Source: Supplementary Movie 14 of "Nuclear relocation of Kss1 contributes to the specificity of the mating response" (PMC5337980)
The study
The author films living budding yeast (Saccharomyces cerevisiae, W303 background) to follow where the MAP kinase Kss1 is in the cell before and after mating pheromone (α-factor), in wild type and in mutants.

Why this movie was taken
It tests a double perturbation. Kss1 carries the D249G mutation, reported earlier to abolish its interaction with the transcription factor Ste12, and the gene for Dig1, a repressor of Ste12, is deleted. Left panel: brightfield. Middle, cyan: CFP-tagged histone Hta2, marking nuclei. Right, yellow: Kss1-D249G tagged with a YFP variant (mCitrine), shown at intensity range 100-1500, so brightness is not directly comparable with movies scaled differently. The same field is in all three panels. Widefield epifluorescence, 40x oil objective, 30 °C. α-factor (1 µM final) is added at time 0. The printed clock runs from -3 to +14 min over 18 frames, about 1 min apart. No scale bar is seen in the frames shown.

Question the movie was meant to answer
How is the yellow signal distributed relative to the nuclei before pheromone, and does that distribution change afterwards?

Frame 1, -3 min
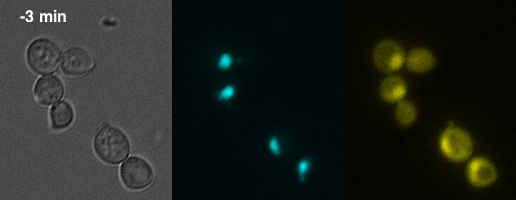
Yeast mating signalling starts when α-factor binds the receptor Ste2, whose G protein activates a kinase cascade (Ste11, Ste7) ending in the MAP kinases Fus3 and Kss1. From other work, inactive Kss1 binds Ste12 in the nucleus and, with Dig1 and Dig2, helps keep mating and filamentation genes off; phosphorylation by Ste7 relieves that repression. Here the D249G mutation should break the contact with Ste12 and Dig1 is missing, so the experiment asks whether Kss1 can still be held in the nucleus, and whether pheromone releases it.

Three minutes before α-factor, the cells are cycling. The upper two pairs are large-budded, each with one Hta2-marked nucleus in the mother and none clearly in the bud, so they have probably not divided their nuclei. In the lower pair each cell has its own nucleus, and one has begun a tiny new bud.

Kss1-D249G fills the cytoplasm, buds included, but is about twice as bright over the nuclei of both upper mothers as in their buds, so some nuclear retention survives the double perturbation. In the lower pair a dimmer interior, probably a vacuole, presses nucleus and cytoplasm to one side. The brightest Kss1 there lies on each nucleus, about twice as bright as cytoplasm equally deep in the same cell, so these cells seem enriched too, although crowding by the vacuole could add to the contrast.

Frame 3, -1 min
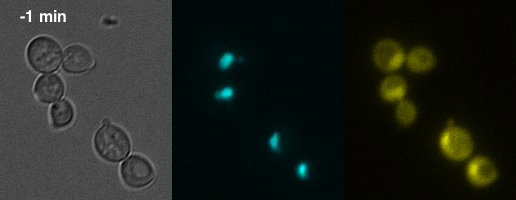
Without pheromone, Kss1-D249G holds a steady distribution: it fills cytoplasm and buds and stays modestly brighter over the nuclei, giving the baseline for judging any response to α-factor.

The nuclei themselves are mobile, as expected when cytoplasmic microtubules push and pull on them. In the lower of the two large-budded mothers, the Hta2-marked nucleus swings toward horizontal, and the Kss1 patch spreads along the same direction. This co-movement supports real nuclear enrichment, since cytoplasm that merely looked thicker would have less reason to follow the nucleus. In the upper mother the nucleus points at the bud neck, and a faint Hta2 spot persists just on the bud side, so a small part of the nucleus may already reach through the neck. No nuclear division is visible.

In the pair farther down, the tiny bud becomes slightly larger and more distinct and contains Kss1, consistent with continued growth in an unarrested cell. The brightest Kss1 there still overlaps the nuclei, beside the presumed vacuoles.

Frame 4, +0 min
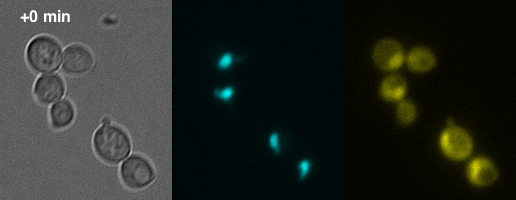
As α-factor is added, Kss1-D249G has not visibly redistributed. It still fills the cytoplasm and buds and remains modestly brighter over the nuclei of both large-budded mothers. That is expected: receptor activation and the kinase cascade take time to act. The brightfield background, steady until now, steps up in this frame, as it would if liquid had just been added, so pheromone has probably reached the well, but only moments ago. The frame can still serve as baseline.

The nuclei keep shifting and deforming. In the lowest cell, the Hta2-marked nucleus moves slightly away from its former position and draws out into a tapered shape, while the dim compartment in the Kss1 signal also shifts. This fits a nucleus squeezed beside a mobile vacuole, though microtubule forces could contribute. In the uppermost mother, the Hta2 spot on the bud side is now a fainter streak, so nuclear entry into the bud remains uncertain. No nucleus has divided, and the tiny bud shows no clear further growth.

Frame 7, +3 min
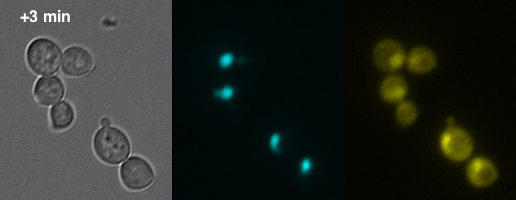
Three minutes of α-factor have not released Kss1-D249G from the nuclei in this strain. It still fills mothers and buds and stays brighter over the Hta2-marked nuclei of both large-budded mothers. The lower mother's nuclear signal dips by roughly a tenth between +1 and +2 min, which a change of nuclear shape or focus could explain. In the companion movies, wild-type Kss1, and Kss1-D249G in cells that keep Dig1, lose about a third of their nuclear contrast in most cells within 3 to 5 min. Budded wild-type cells do so too. CDK activity after Start dampens pheromone signalling in other work, but budding alone is therefore unlikely to explain the retention here. Kss1 location does not report its phosphorylation, so the kinase could be active and still retained.

The small bud becomes larger, rounder and more distinct, so it keeps growing. Its mother had already passed Start, and pheromone normally arrests the cycle before that point, so growth here does not mean the cell is insensitive.

In the lowest cell, the nucleus loses its tapered tail and becomes compact by +3 min. Changing vacuole pressure or a turn out of the focal plane could explain this. No nucleus has divided.

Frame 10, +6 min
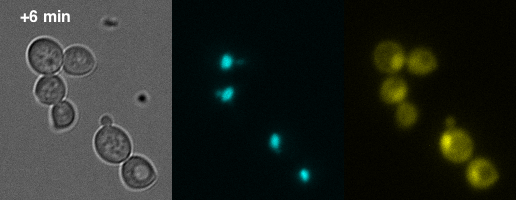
By six minutes in α-factor, Kss1-D249G still shows no clear release from or accumulation in the nuclei. It fills mothers and buds and stays modestly brighter over the Hta2-marked nuclei of the large-budded mothers. Loss of the Ste12 contact and of Dig1 therefore leaves some enrichment that early signalling, if under way, has not visibly removed. Dig2 or another nuclear partner could hold this pool; Dig1 and Dig2 are thought to tether the sister kinase Fus3 in the nucleus (PMC2219999).

In the lowest cell, the nucleus first tilts, then moves away from its neighbour by roughly a quarter of a cell diameter, mostly between +4 and +6 min. Brightfield, which showed a round compartment before pheromone and lost it at +3 and +4 min, resolves it again at +5 and +6 min, matching the Kss1-poor interior and strengthening the vacuole interpretation. The brightest Kss1 follows the nucleus round the vacuole while also spanning adjacent cytoplasm, so part of the signal is probably nuclear. Vacuole pressure or microtubule pulling could drive the shift.

The faint Hta2 lobes on other nuclei persist while bending; they may be less compact chromatin, perhaps ribosomal DNA. No nucleus divides, and the small bud goes on enlarging.

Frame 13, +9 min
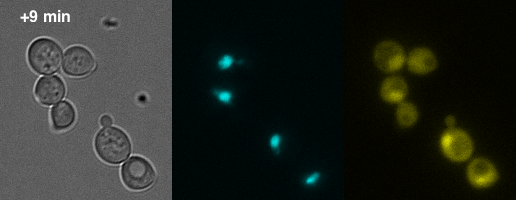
Nine minutes into α-factor, the cells still retain modest nuclear enrichment of Kss1-D249G, with no clear release. The lower large-budded mother gives a good test: its Hta2-marked nucleus shifts toward the bud neck, and the brighter Kss1 patch moves with it to that side of the cell. This again supports a pool moving with the nucleus. In the uppermost mother, the patch is slightly less distinct, roughly a tenth dimmer than at +6 min, but its nucleus also broadens, so a change in shape or focus could explain this as well as a small loss.

At +8 min the uppermost nucleus briefly sends much more Hta2 signal through the neck into the bud, and it fades again by +9. Chromatin probably pushes in and withdraws, as nuclear positioning forces could cause, but drift through the focal plane is possible.

The lowest cell's nucleus is the most mobile, lengthening, briefly rounding and then tilting the other way along the cell edge. The vacuole shifts toward the neighbouring cell, while the brightest Kss1 becomes a crescent on the opposite side, centred on the nucleus and spilling into cytoplasm. The vacuole is probably confining the nucleus, with microtubules perhaps turning it.

No nucleus divides and no mating projection appears, which is unsurprising this early in mostly budded cells. The small bud keeps growing.

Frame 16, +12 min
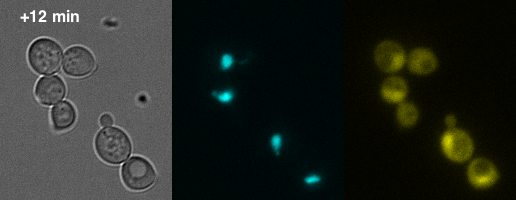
At twelve minutes in α-factor, Kss1-D249G is still not clearly released: both large-budded mothers keep it modestly brighter over their Hta2-marked nuclei. In the uppermost mother the patch looks crisper as the nucleus becomes more compact, but its nuclear signal stays near the +9 min level rather than returning to the earlier one. A slight loss, bleaching or focus could account for that; the change is far smaller than the release seen in the wild-type companion movie. In the lower mother the nucleus bends, broadens and compacts again within three minutes, while the Kss1 patch stays over it.

From +11 min the uppermost mother's faint Hta2 streak reaches farther into the bud as a thin, curved thread. It may be a small extension of chromatin, perhaps ribosomal DNA, through the neck; in cells held in mid-mitosis, Hta2 threads overlapping ribosomal DNA have been seen (PMC9375157). The main nuclear mass stays in the mother, so this is not visible nuclear division.

In the lowest cell the nucleus swings toward horizontal, mostly between +10 and +11 min, and lies beneath the vacuole. The brightest Kss1 occupies the same crescent and is strongest near the nucleus, though it is broader than the nucleus alone. The small bud continues to enlarge.

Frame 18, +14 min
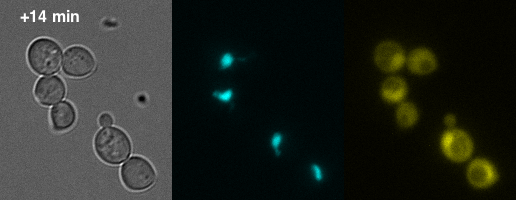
By fourteen minutes in α-factor, the cells still hold Kss1-D249G modestly enriched over the nuclei of both large-budded mothers, with no clear release. The movie therefore ends much as it began: a broad cytoplasmic pool plus nuclear excess. Relative to cytoplasm in the same mothers, that excess has fallen by less than a tenth, against about a third in most cells of the wild-type and D249G-only companion movies. Dig2 or another partner may retain it. Because wild-type budded cells release Kss1 under these conditions, weak signalling after Start is a less likely cause than altered retention, but no pathway readout proves that these cells responded.

In the lowest cell, the nucleus bends at +13 min, then stands nearly upright along the cell side by +14. The brightest Kss1 follows it, which strengthens the case for nuclear enrichment there, although the vacuole shifts the opposite way and could displace cytoplasm too. The vacuole fades in brightfield, as it did briefly earlier, but its Kss1-poor interior remains, so it has probably changed focus rather than collapsed.

The lower large-budded mother now sends a faint Hta2 thread toward the bud neck, resembling the persistent thread in the uppermost mother. Both main nuclear masses remain undivided. The small bud is now well over its size at +3 min, so polarized growth has not stopped.

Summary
In budding yeast, α-factor acts through the receptor Ste2 and a kinase cascade to activate Fus3 and Kss1. In other work, inactive Kss1 sits with Ste12 and Dig1/Dig2 in the nucleus, helping keep mating and filamentation genes off. Here the D249G mutation should break the Ste12 contact, and Dig1 is absent.

Before pheromone (-3 to 0 min), Kss1-D249G fills cytoplasm and buds but is about twice as bright over the Hta2-marked nuclei of the two large-budded mothers as in their buds. This persists to +14 min with only a slight decline. In the lower pair, a presumed vacuole crowds nucleus and cytoplasm together, but the brightest Kss1 stays on the nuclei, even as the lowest one moves.

The cells stay active: nuclei move and bend, and the small bud goes on enlarging to the end. No main nucleus divides and no mating projection appears, which is unsurprising in mostly budded cells over so short a time.

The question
Before pheromone, Kss1-D249G is distributed through the whole cell with a nuclear excess (-3 to 0 min). Afterwards I see no clear release or accumulation (+3 to +14 min). Averaged over the four nuclei, the excess over cytoplasm is nearly unchanged at +3 to +5 min. In the companion movies it falls by about a third in wild type and in D249G with Dig1 present, including in budded wild-type cells, and by less than a tenth in dig1∆ alone. Poor release thus goes with loss of Dig1. Basal excess is lower than in wild type, yet higher than in most dig1∆ ste12∆ cells, so Ste12 probably still contributes, directly or by promoting expression of a partner such as Dig2, itself a Ste12 target (PMC2219999). The limits are four nuclei, widefield blur, vacuoles that distort the comparison, and no pathway readout.

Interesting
First, both large-budded mothers extend faint Hta2 threads toward or into the bud without dividing their main nuclei; the uppermost brightens briefly at +8 min and is longest from +11 to +14 min. In cells held in mid-mitosis, Hta2 threads overlap ribosomal DNA and nuclear extensions bend around the vacuole (PMC9375157). The threads are fairly certain, their identity is not. Nucleolar and nuclear-envelope markers with z-stacks would test this.

Second, the lowest cell's nucleus repeatedly moves and reorients beside the presumed vacuole, especially after +4 min. Vacuole crowding or microtubule pulling could drive it; nuclei squeezed between vacuole and plasma membrane are seen in about a fifth of growing S/G2/M cells (PMC9375157). The motion is clear, the cause is not. A vacuole dye, labelled tubulin and brief nocodazole treatment would separate them.

Third, Kss1-D249G appears about five times as abundant here as in the D249G movie with Dig1 present, allowing for the stated intensity ranges and assuming equal exposure. Kss1 is also raised in dig1∆ but not in dig1∆ ste12∆, so freed Ste12 probably drives its expression. Such excess kinase might itself blunt release by outstripping Ste7. Within this field the lower pair is brightest, perhaps from cell-cycle stage, thickness or focus. Holding Kss1 at a fixed level from a Ste12-independent promoter would test whether abundance or lost Dig1 causes the retention.

